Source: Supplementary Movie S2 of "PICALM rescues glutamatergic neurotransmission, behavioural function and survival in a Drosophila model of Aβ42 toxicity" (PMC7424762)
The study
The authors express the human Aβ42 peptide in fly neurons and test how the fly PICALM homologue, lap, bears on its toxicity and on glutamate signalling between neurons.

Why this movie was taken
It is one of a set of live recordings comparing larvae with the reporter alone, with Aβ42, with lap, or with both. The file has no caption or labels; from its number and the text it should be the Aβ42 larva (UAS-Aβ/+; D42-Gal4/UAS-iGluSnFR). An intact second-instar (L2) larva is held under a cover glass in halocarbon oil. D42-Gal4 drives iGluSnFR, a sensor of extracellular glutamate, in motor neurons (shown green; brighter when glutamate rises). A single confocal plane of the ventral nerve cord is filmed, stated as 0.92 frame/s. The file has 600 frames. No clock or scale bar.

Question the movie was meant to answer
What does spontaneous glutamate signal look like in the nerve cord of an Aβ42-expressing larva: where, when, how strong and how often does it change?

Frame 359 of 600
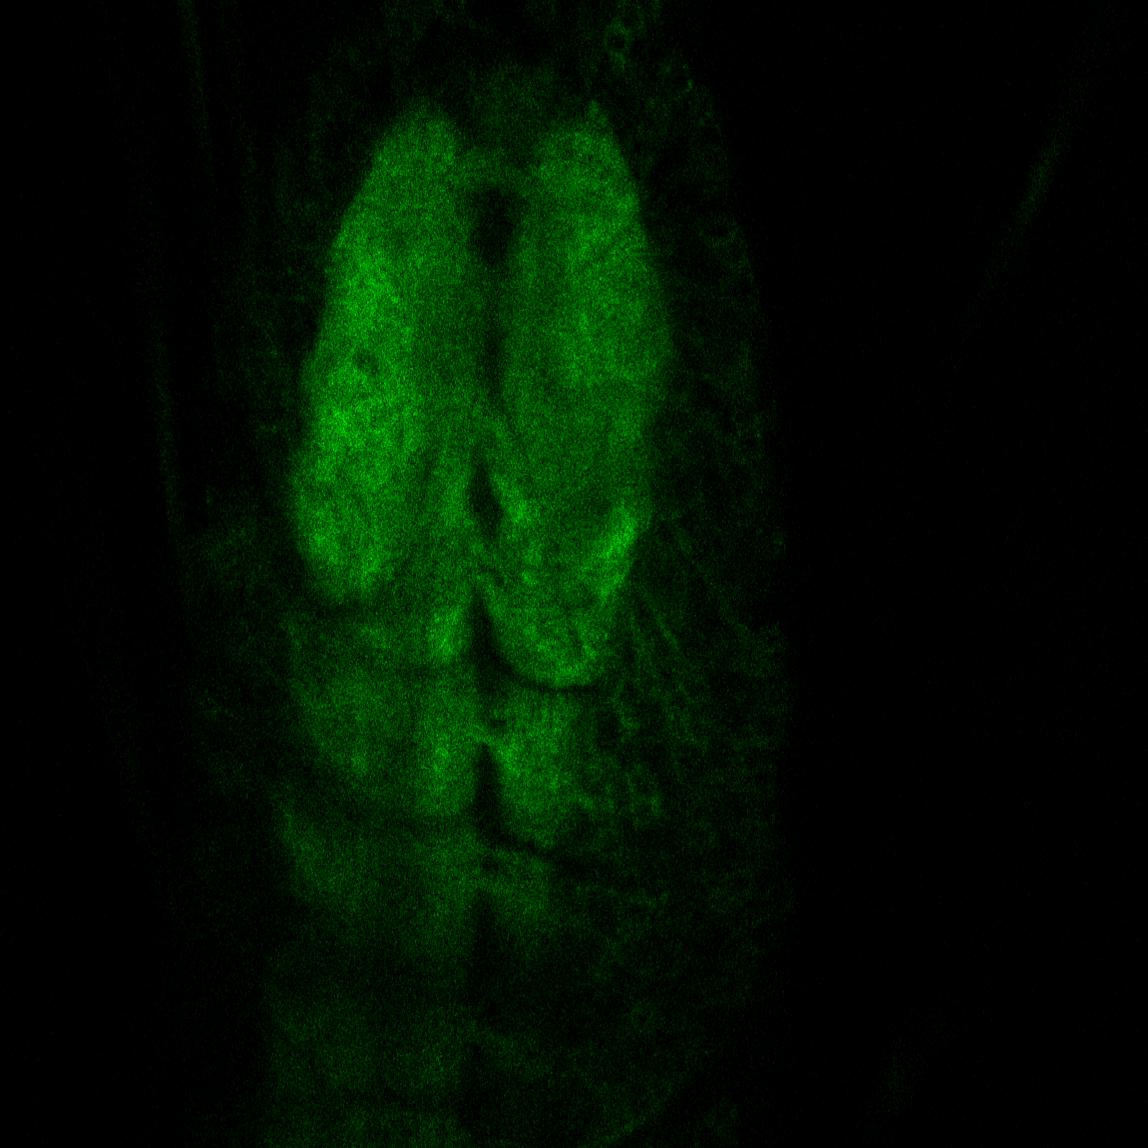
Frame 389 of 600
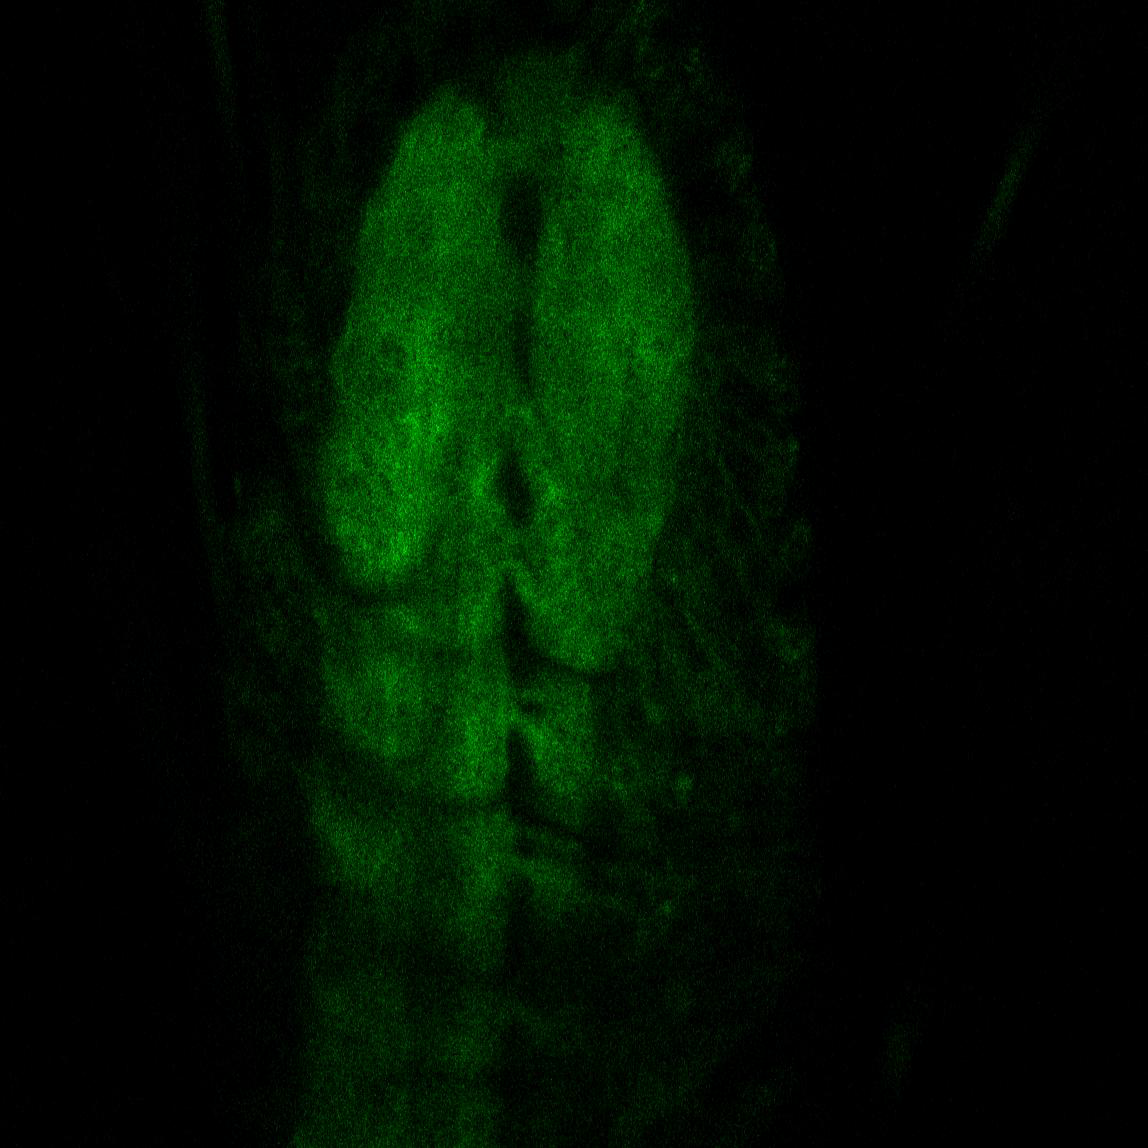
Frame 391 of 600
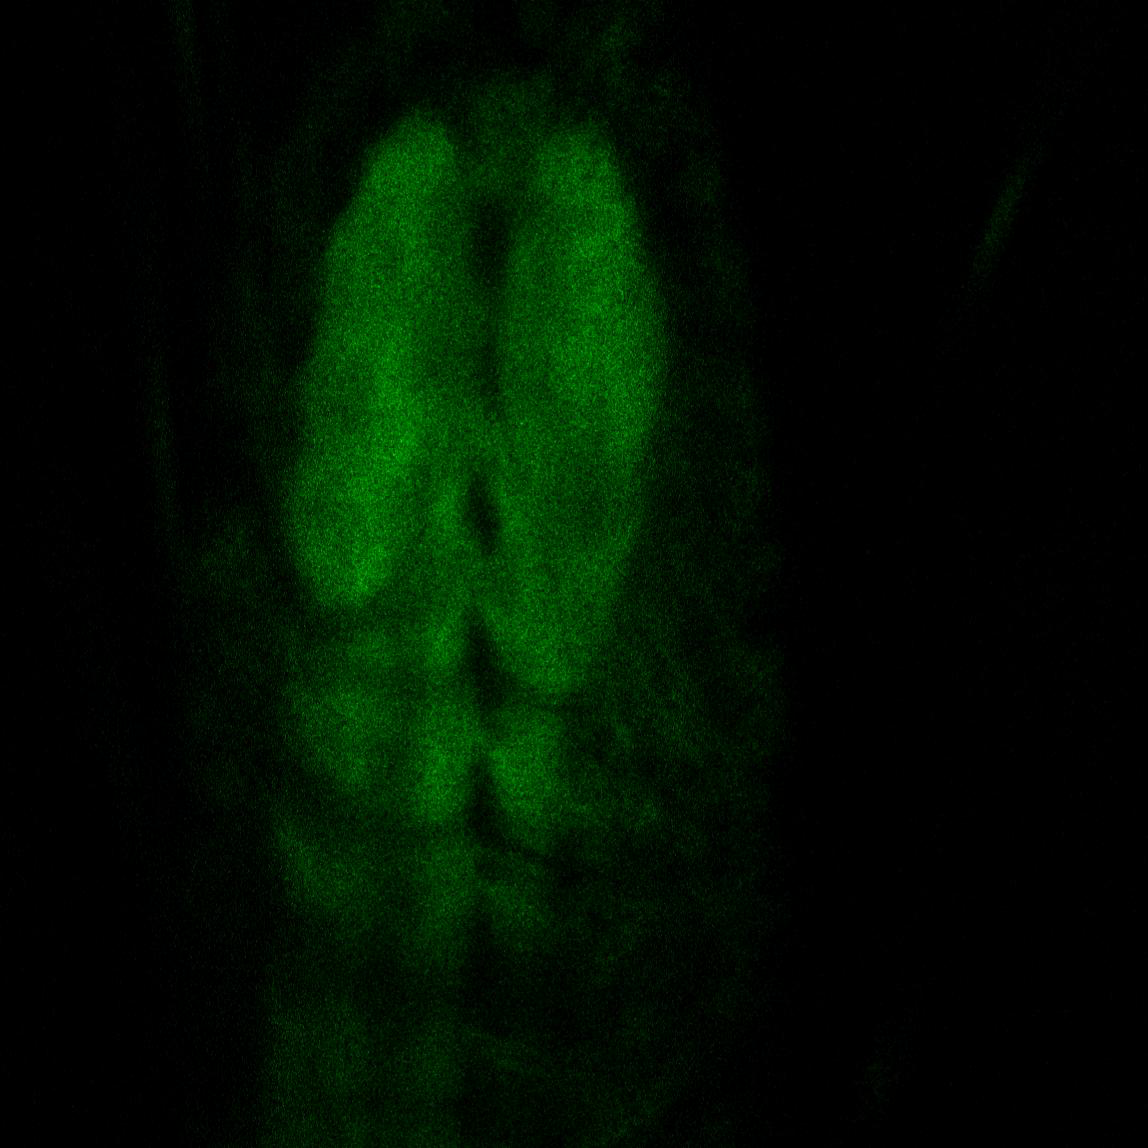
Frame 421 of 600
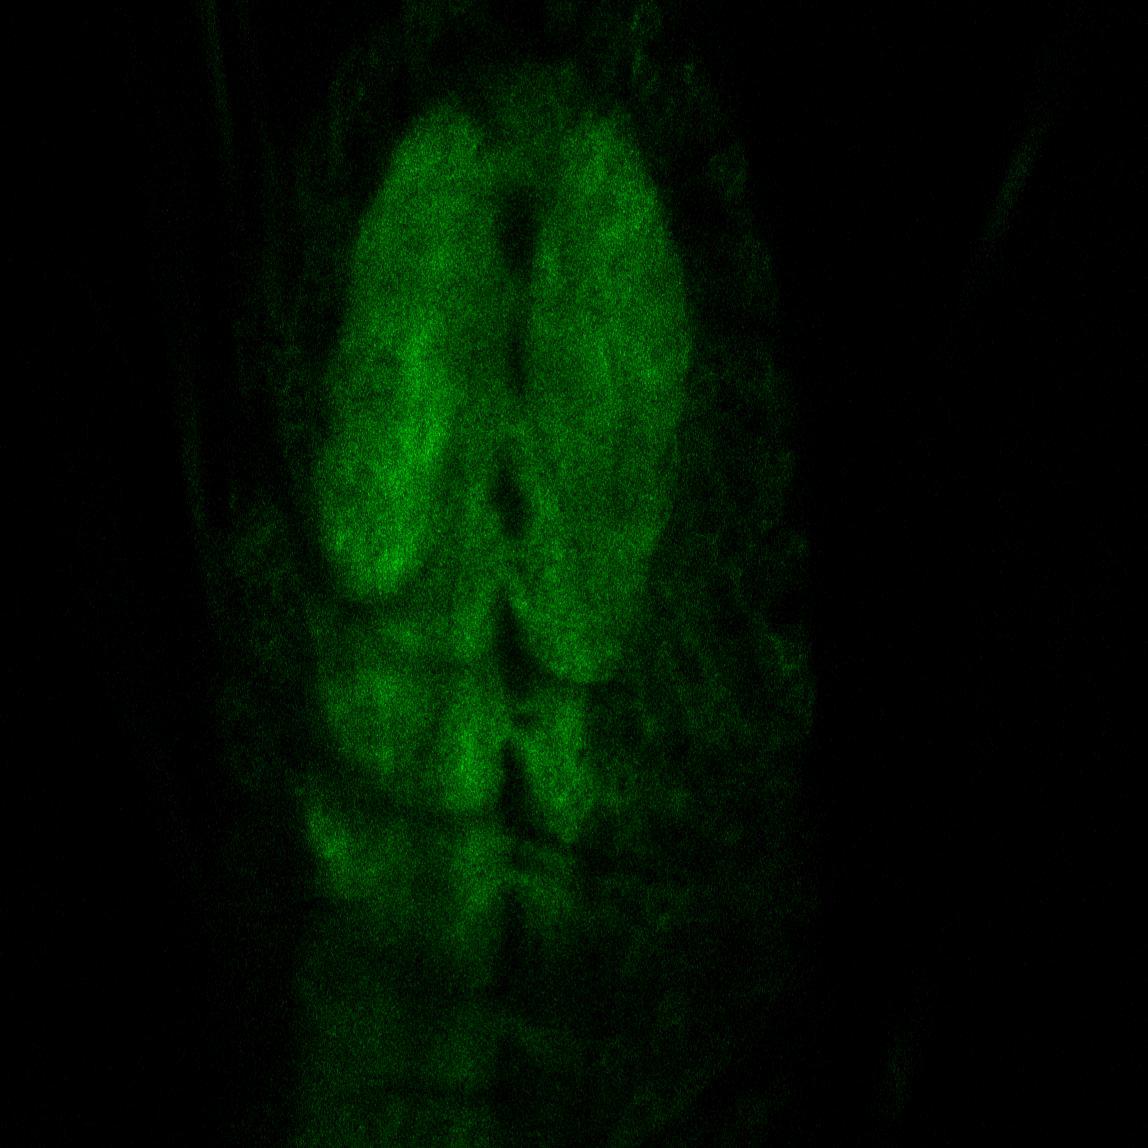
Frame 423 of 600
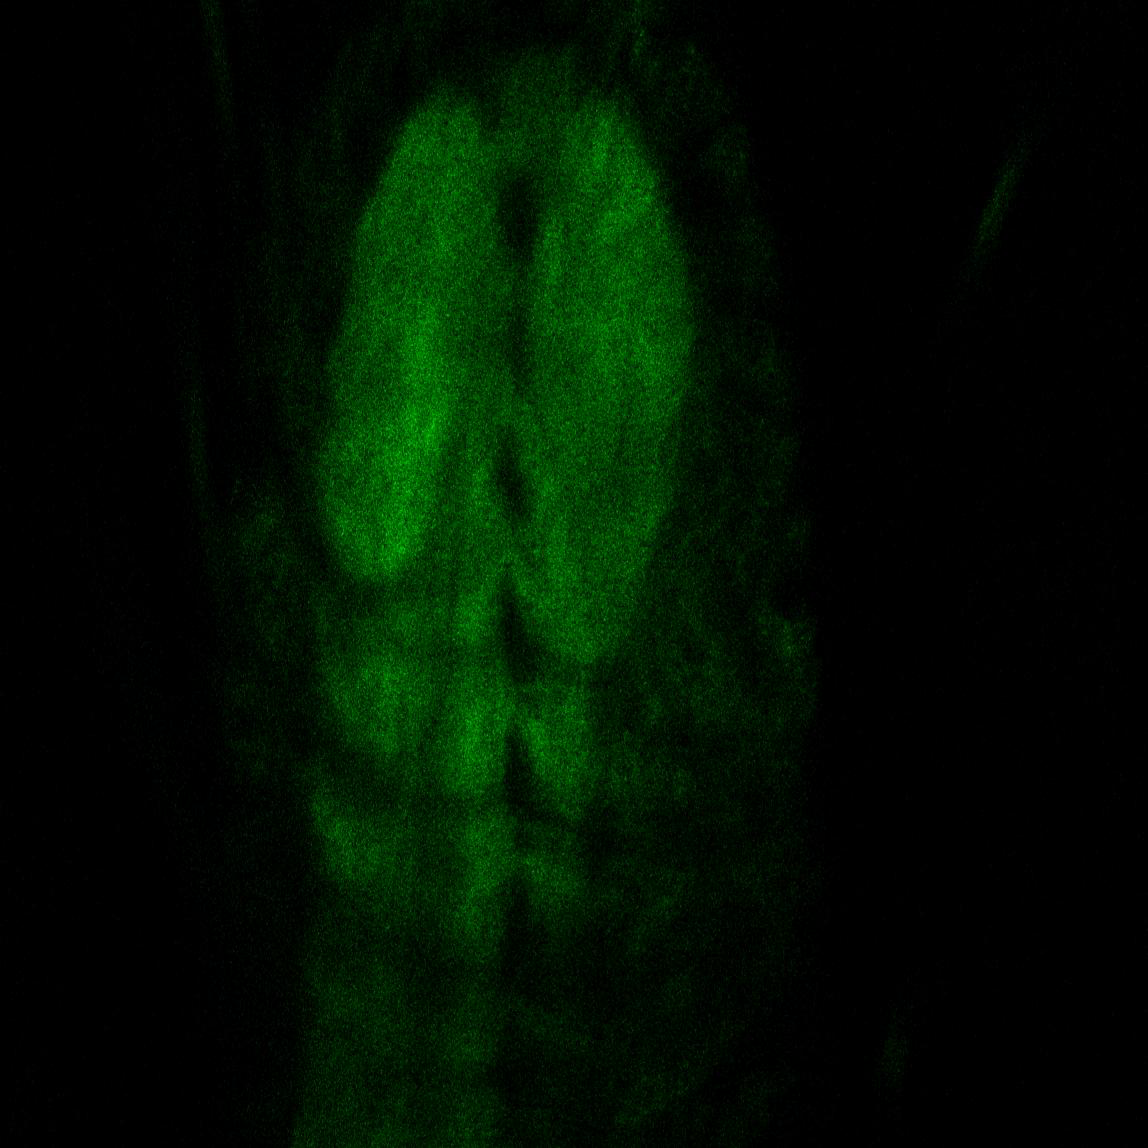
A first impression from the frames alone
The tip keeps a beat whether or not the wave spreads: failed starts fall on the same schedule as full waves. Frames and notes: from 339 the tip rises start near 339, 357, 374, 393, (402), 427, 446, 464, 488, 504, 525, 549, 568 and 588. Apart from 393-427 the gaps are 16-24 frames, and the starts that die (427-430, 488-494, 504) fit the beat of those that spread. The wave started off-beat at 402 stalls at 404-411 and moves on at 412-414, about one usual interval after 393. Inference: a rhythm generator at or upstream of the tip may run independently of a separate gate that decides whether the next segments are recruited. If so, Aβ42 or lap could change propagation without changing the beat, and counting only full waves would hide this. Exceptions are the modest rise at 511-513 and the less regular early train (84, 89, 94, 107, 127, 131).

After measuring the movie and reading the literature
Tail-end nerve bursts often fail to spread
In a living fly larva, glutamate flashes recur at one end of the nerve cord (probably the tail) and some die without becoming a wave, but the claim that failed flashes keep time with full waves did not pass testing here and fits only part of one other larva.

The larval nerve cord makes slow waves of motor activity, normally launched from the tail end for forward crawling. The question is whether the launch point keeps time when a wave fails. The direct test came out against it here: the five failed starts of this movie fit a common beat no better than randomly placed ones (p=0.09-0.22).

The failed starts themselves are real. After registration, kymographs show waves running from the tip down both lobes. From frame 338 the tip fires 14 times; 9 starts spread, one only partly, and 5 die: 391, 427, 486, 504 and 509. They reach normal tip brightness, and frames 430 and 504 are in focus with a local rise. But a jerk of the animal lies near 4 of the 5 failures and none of the 9 spreading starts (cutoff chosen afterwards). Movement may stop a wave or hide its spread; a single plane cannot tell.

Only 3 of 5 failures follow the previous start by 16-24 frames, and only 1 has such an interval on both sides. Intervals between full waves vary little (SD 2.4), those touching a failure a great deal (SD 9.6, p=0.03). The reader's good fit excused 393-427 and set aside 511-513. A refractory period of 12-14 frames alone gives similar regularity (p=0.06-0.33).

The lap movie is mixed. Seven starts in frames 52-206 come every 22-28 frames although 4 do not spread. Corrected for picking that epoch, p=0.012-0.035; but timing one doublet at its first peak makes it 0.35. From 310 its mostly tip-confined train is faster and uneven, and intervals after full waves are longer than after failed ones (p=0.03, four full waves). A clock blind to spreading is thus not supported; partial separation in some epochs is possible. The control has about four events, and movie 4 is spoiled by motion.

The source paper plots one small ROI and counts events and heights; in the passages read it does not analyse intervals or spread. Failed posterior starts are known as 'posterior bursts' or 'aborted waves' (PMC9018013), and start and spread have been scored separately (PMC11965661). Only the timing of failed against full starts was not found in print, and it rests on one epoch of one larva. Nothing follows about Aβ42 or lap. Several larvae filmed through depth, with dozens of failures each, would decide it.

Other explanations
1. Random starts with a 12-14 frame refractory period. For: matches the Aβ movie, and failed starts fit a beat no better than chance. Against: does not explain frames 52-206 of the lap movie unless the 172 timing is used. 0.35 for the Aβ movie.

2. Failure alters or resets the rhythm. For: quick repeats (84/89/94, 127/132, 504/509), the faster late lap train, longer intervals after full waves in the lap movie. Against: no such difference in the Aβ movie (p=0.56), and early lap movie. 0.35.

3. Movement. For: jerks near 4 of 5 failed and 0 of 9 spreading starts; sharpness drops about 25% at 391-392, 428 and 505. Movement may cut a wave short, or shift the plane so that spread is missed. Against as the source of the tip rises: 430 and 504 are in focus and local, tip minus medial neuropil still peaks at all five failures (0.24-0.38), correlation with sharpness -0.02 and motion 0.13. As source of the rises 0.1; as reason that spread fails or is missed 0.35.

4. Single plane: a wave may run on out of plane. Not excluded; the tissue drifts and shifts in depth.

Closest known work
Nearest: PMC9018013 (opened; 2022). Isolated third-instar CNS, Ca2+ imaging: 'posterior bursts' are bilateral A8-A5 bursts not followed by forward waves, earlier called 'aborted waves'; oxotremorine raises them and at the top dose lowers forward waves; isolated posterior segments burst in the drug, isolated anterior abdominal ones do not. Same: failed posterior starts, a posterior rhythm source, burst and wave rates changing separately. Left as new: only the timing of failed against full starts, in intact L2 with a glutamate sensor; not found in the passages read.

PMC4637366 (opened): forward waves from A8/9 in bouts, period 8.1±2.8 s. Same wave; no failed-start timing in the passages read.

PMC11965661 (opened): 27.5% (L1) and 20% (L3) of spontaneous events trigger no chain; per-segment propagation probabilities. Scoring start and spread separately is already done.

PMC3616270 (opened; model): under constant drive the next A8 start waits on inhibition left by the previous wave, so rhythm and spread are coupled.

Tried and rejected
- Movement/focus as the source of the tip rises: rejected; as the reason that spread fails or is missed: not rejected.
- Repeated or spliced frames: none found.
- Autocorrelation: weak, 0.26-0.27 at 19 frames in the Aβ movie; 0.43 at 26 in lap frames 30-220; 0.16 at 27 in the late lap movie.
- Merge rules 0, 5, 8 change the CV (0.53, 0.36, 0.27); all reported.
- Epoch choice in the lap movie: corrected; p=0.012-0.035, or 0.35 with 172 in place of 178. Against random starts with dead time: p=0.0004-0.005, or 0.04-0.14 with 172.
- Movie 4 re-registered, still tied to motion. Movie 1 too few events.
- Not possible here: several larvae per genotype, and a volume scan to see whether failed waves run on out of plane.

